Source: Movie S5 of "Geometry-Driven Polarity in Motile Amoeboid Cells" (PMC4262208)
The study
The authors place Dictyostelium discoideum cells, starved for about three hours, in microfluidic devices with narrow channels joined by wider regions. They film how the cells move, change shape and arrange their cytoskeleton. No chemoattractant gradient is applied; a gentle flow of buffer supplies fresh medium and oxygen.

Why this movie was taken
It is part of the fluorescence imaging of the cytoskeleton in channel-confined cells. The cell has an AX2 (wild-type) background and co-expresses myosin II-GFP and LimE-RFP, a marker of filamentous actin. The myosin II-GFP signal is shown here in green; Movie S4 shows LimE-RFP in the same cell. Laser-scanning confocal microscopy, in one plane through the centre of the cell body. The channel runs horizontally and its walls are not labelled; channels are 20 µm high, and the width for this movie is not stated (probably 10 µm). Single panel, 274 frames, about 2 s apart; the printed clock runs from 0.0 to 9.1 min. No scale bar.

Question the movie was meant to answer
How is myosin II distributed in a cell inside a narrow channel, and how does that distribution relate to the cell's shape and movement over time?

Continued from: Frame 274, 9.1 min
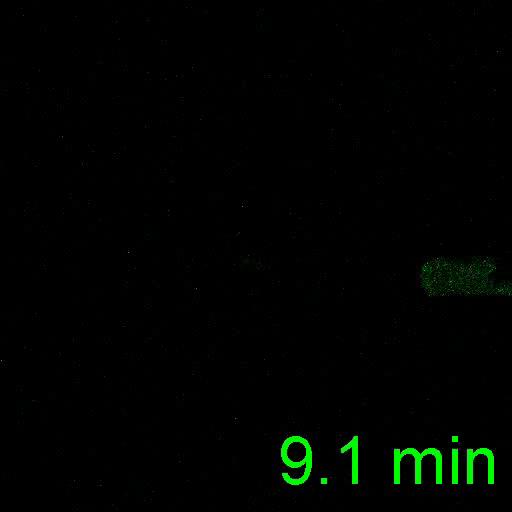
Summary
This *Dictyostelium* cell crawls persistently along the channel. Its front repeatedly re-forms while its rear follows. Actin polymerisation probably drives the pseudopods; rear contraction and cytoplasmic flow may help fill them, though the movie shows neither directly. Early movement is stepwise: the rear holds, becomes concave, then releases (0.6–0.8 min), and later peels off one wall at a time (1.4–1.9 min). From about 2 min the rear follows more smoothly, apart from a slow spell at 5.8–6.2 min. The front alternates between walls, with handovers at about 2.3, 3.8, 4.2, 5.0, 5.4, 6.0, 7.0 and 7.8 min, broken by broad or mid-channel fronts (1.7, 6.6, 8.3–8.7 min). Losing prongs drain to strands, then retract, fade or are overtaken. Over 9.1 min the rear covers about nine channel widths without reversing direction, roughly 10 µm/min if the channel is 10 µm wide. A second cell, probably following, appears behind around 6 min and nearly vanishes by 9.1 min.

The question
Most myosin II-GFP is grainy and spread through the cell, consistent with a large soluble pool. On top of this lies a rear bias that comes and goes. The rear is brightest just before and after its release (0.6–1.0 min). A thin rim then lines it at 3.2–4.0 and 5.0–5.5 min, most clearly at 6.8–7.4 min (about 1.5 times the body), and weakly at 8.0–9.1 min, while the leading edge is lower. F-actin is usually lower at this rim in the LimE-RFP movie of the same cell, so cell thickness does not explain it. Rear cortical myosin II is also reported in *Dictyostelium* under agarose (PMC7007555) and in 5 µm channels (PMC7849737). The rim is weak at 5.6–6.2 min, when the rear slows, but also at 7.4–8.0 min, when it does not, so steady advance does not require a visible band. Myosin II also gathers for seconds elsewhere: along a peeling edge (1.8–1.9 min), at a stalled lobe (2.8–3.1 min), in failing prongs (0.6, 5.6–5.9, 8.1 min) and equally in advancing ones (2.4, 3.9, 5.1, 7.2 min). The noisy signal, single plane and lack of perturbation leave its cause and effect open.

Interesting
1. The front switches walls many times while the direction of travel persists. Pseudopods may compete for limited actin regulators or membrane while a longer-lived axis fixes the rear. The switching is clear; the mechanism is a guess. The study's myosin II-null movie shows a cell that keeps one direction with a smoother front, so myosin II may shape the prongs more than hold the axis. One cell cannot settle this. Counting prongs in many null and wild-type cells, with a Ras or PIP3 reporter and channels of different widths, would test it.

2. Prongs often gain myosin II, but not only when they fail: over the whole movie, growing and shrinking prongs carry similar levels. The 8.1 min strand, at over twice the body's level with little F-actin, is the best case for squeezing by filaments. I am confident in the lack of a simple rule and less so in the meaning. A volume-filling dye for ratio imaging would separate filaments from cytoplasm, and GFP-tagged 3xAsp myosin, which does not assemble filaments in vitro (PMC523230), would show what a soluble pool alone looks like.

3. A second cell moves the same way, along one wall. The study's other movies also show cells walking on a single sidewall, so this may be an ordinary mode rather than following. It could instead be following cAMP, whose synthesising enzyme is enriched at the rear of streaming cells (PMC5445419), or a deposited trail, or responding to flow. Confidence is low with one pair. Reversing the flow, comparing adenylyl cyclase (*acaA*) mutants as leaders, and scoring many pairs would separate these.

